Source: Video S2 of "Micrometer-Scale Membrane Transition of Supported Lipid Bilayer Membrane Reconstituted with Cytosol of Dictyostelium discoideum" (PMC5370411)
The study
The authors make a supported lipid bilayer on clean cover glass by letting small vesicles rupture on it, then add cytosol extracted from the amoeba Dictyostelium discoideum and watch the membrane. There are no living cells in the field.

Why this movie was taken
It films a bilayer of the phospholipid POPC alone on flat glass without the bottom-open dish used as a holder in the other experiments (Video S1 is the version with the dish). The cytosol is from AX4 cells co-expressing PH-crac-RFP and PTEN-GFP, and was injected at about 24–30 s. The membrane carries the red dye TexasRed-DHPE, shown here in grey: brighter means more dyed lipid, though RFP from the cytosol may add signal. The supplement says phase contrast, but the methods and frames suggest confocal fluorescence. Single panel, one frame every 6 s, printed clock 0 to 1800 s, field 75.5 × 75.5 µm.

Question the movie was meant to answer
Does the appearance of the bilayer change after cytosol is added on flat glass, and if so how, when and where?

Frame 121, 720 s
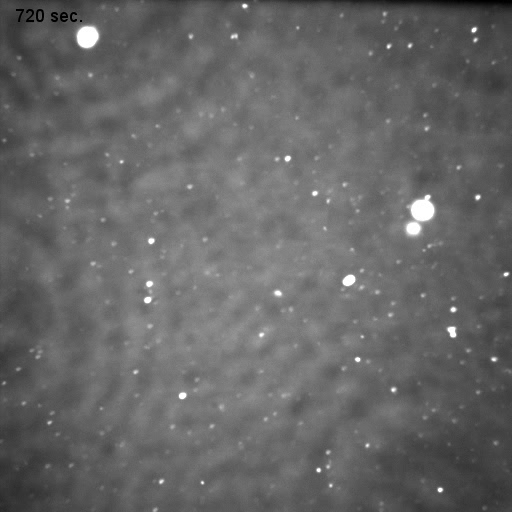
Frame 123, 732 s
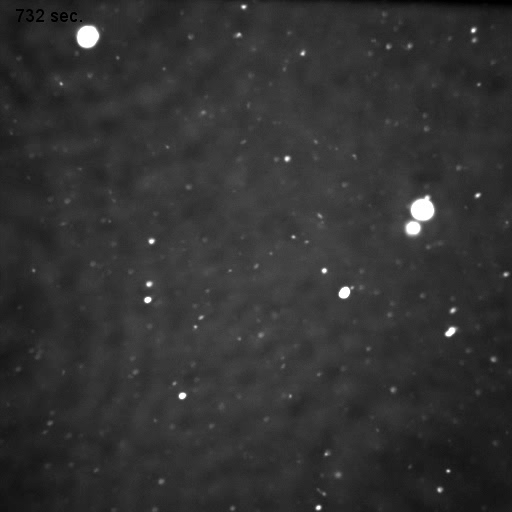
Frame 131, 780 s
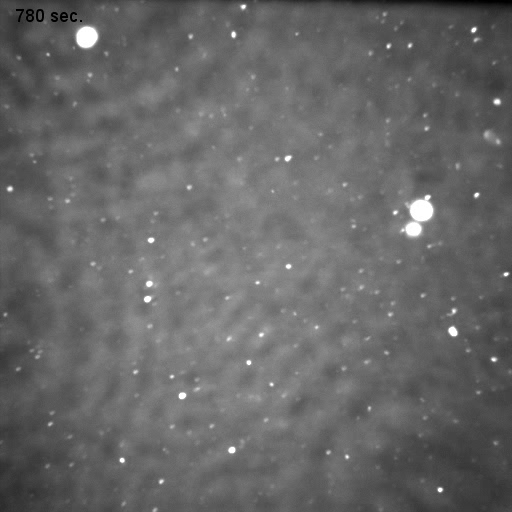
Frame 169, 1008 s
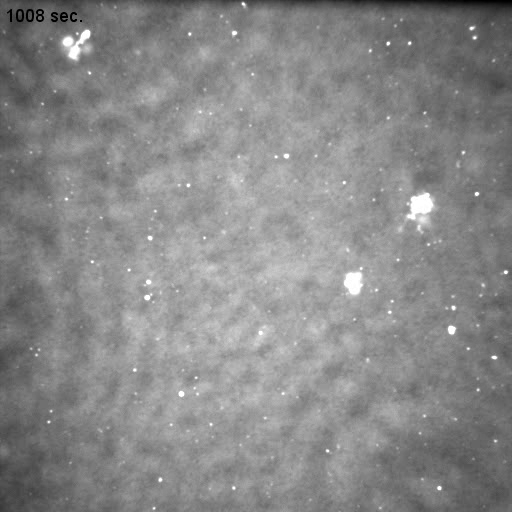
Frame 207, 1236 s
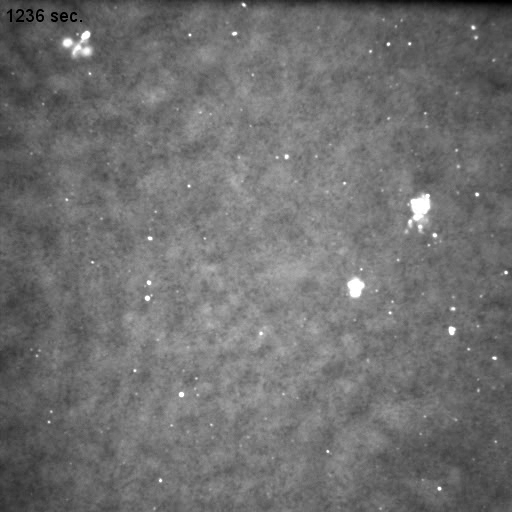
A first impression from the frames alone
Distant bodies turn from round to lobed in the same 6 s step, while the smaller one lags by about 18 s. Seen: both large bodies are smooth at 864 s and lumpy at 870 s; the companion touching one of them stays round until about 888 s. Inference: a field-wide trigger (osmotic change, cumulative light dose, pH, lipase or ATP loss) crosses a threshold, with size or dye content setting the delay. The lag in a touching body argues against a signal spreading by contact. A focus step could reveal hidden lobes, but the bodies looked smooth at a similar sheet signal at 822 s and the lobes persist.

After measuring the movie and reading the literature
Two round lipid bodies break up together
About 840 seconds after amoeba cell extract was added, the only two large round lipid bodies in view, 56 micrometres apart, both turned into lumpy clusters within the same 6-second interval, for a reason that this movie cannot settle.

The cause cannot be tested here: there is no control movie without active extract, with varied light or osmolarity, or with many bodies. The event itself is real.

After the extract is added, lipid threads lift off the sheet. By about 460 s the field holds two large round bodies and a smaller companion touching one of them; the right-hand pair is seen rounding up from a thread, and the left body appears at 414 s. Between 864 and 870 s both large bodies, 2 of 2, lose their smooth outline and become clusters of knobs. The left one falls from circularity 0.98 to 0.84 in that frame and 0.51 two frames later. The right one is clear by eye, but its contour is spoiled by its neighbour. The companion is round at 870 s, out of focus at 876 s and notched at 888 s, a lag of 6-18 s.

Display, focus and drift do not explain the left body: sheet level is the same when it is smooth and when it is lobed, and the field did not move. Saturation hides whether smaller vesicles were already packed inside.

A single trigger thrown across the field is weakly supported. Only 3 of 5 followed bodies change within 24 s; a right-hand chain was lobed already and a small anchored body changed after 924 s. Two failures within a shared 100 s window would fall in one frame about one time in sixteen (inference), and the pair was chosen after the fact.

A slower shared clock is my preferred reading, at about 60%. In the other movie one body, 1 of 1, is round at 354 s and two-lobed at 360 s. Fine grain in the sheet starts rising within about a minute of break-up in both movies. Against it: grain comes first in that movie but at or after break-up here, the main onset shifts with the fit, a second measure stays flat to about 930 s, and that other body had been irregular before rounding up, and might have met a drifting ball. Boiled extract makes no pores in the sheet and cooling delays them, but nothing comparable was reported for the bodies. A cytosolic protein is thus possible, about 35%; osmotic drift and coincidence remain open.

The paper does not mention the break-up; Fig. S5 shows the clusters at 1176 s without comment. Delayed rupture of multivesicular vesicles by nystatin is the nearest known result that I opened. This is an unreported event of a familiar kind. Recording many bodies, with boiled extract and varied light, would decide.

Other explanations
1. Sudden field-wide trigger at 864-870 s (flow jolt, osmotic step), the first reader's strict reading: about 15%. For: 2 of 2 large bodies in one frame. Against: no frame shift or sheet step, companion 6-18 s later, anchored body later.
2. Pure coincidence: about 20%. If both times were uniform over 474-1800 s, sharing a frame would happen about 0.5% of the time, but the pair was noticed after the fact and n = 2.
3. Light dose alone: under 10%. Same 6 s interval, yet 360 s against 870 s; exposure per movie is unknown, so not excluded.
4. Slow osmotic drift (for example evaporation): about 15%, a version of the shared clock. A's shrinkage fits deflation; its ever rounder outline does not fit a slack single-walled vesicle. Not testable here.
5. Focus or display: under 3% for the change in A. Hidden inner vesicles inside a smooth skin remain possible and fit the main reading.
6. Contact spreading: not for A and B; open for the companion, which touches B and follows it.
(2 and 4 overlap with the main reading or each other; figures are judgements.)

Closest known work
Nearest opened: PMC12464136 (abstract and selected passages): nystatin ruptures outer, then inner vesicles of multivesicular POPC-ergosterol vesicles after measurable delays; same kind of delayed rupture, but a known drug, other lipid mix, transmitted-light single vesicles. What is left as new: an unreported abrupt, same-frame break-up of two distant lipid bodies in crude Dictyostelium cytosol. PMC5370411 (source, opened): near-synchronous pores in the sheet, not the bodies. PMC4429478 (opened, selected passages; same group): the cytosol makes fixed lipid patches swell and buckle over ~10 min; gradual, no abrupt break-up. PMC10859933 (opened, selected passages): osmotic deflation makes giant vesicles bud and later swelling can lyse them; controlled osmotic steps. PMC9965983 (opened, selected passages): review citing phospholipase-driven budding of giant liposomes; plausibility only. PMC3705284 (abstract seen; the opening found no matching passages): melittin deforms single liposomes. PMC11805505 and PMC8323123 (search abstracts only): 'torn bag' rupture of multivesicular extracellular vesicles; light-driven vesicle division with a photosensitiser.

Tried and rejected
Focus/display artefact for A: rejected by equal sheet level at 858 and 876-888 s. Stage jolt: frame shifts <=0.2 px; a brief fluid jolt cannot be excluded at 6 s sampling. Automatic contour of B: unusable, replaced by crops. Sheet brightness rise at 800-850 s as a trigger: not usable because frames appear contrast-stretched. Bodies as an early warning ahead of sheet change: dropped, since grain began before break-up in the other movie. Size alone setting the delay: not supported, the smallest anchored body changed last although the smaller companion also lagged; too few bodies to test. First grain-timing run returned nothing, rerun as a check.

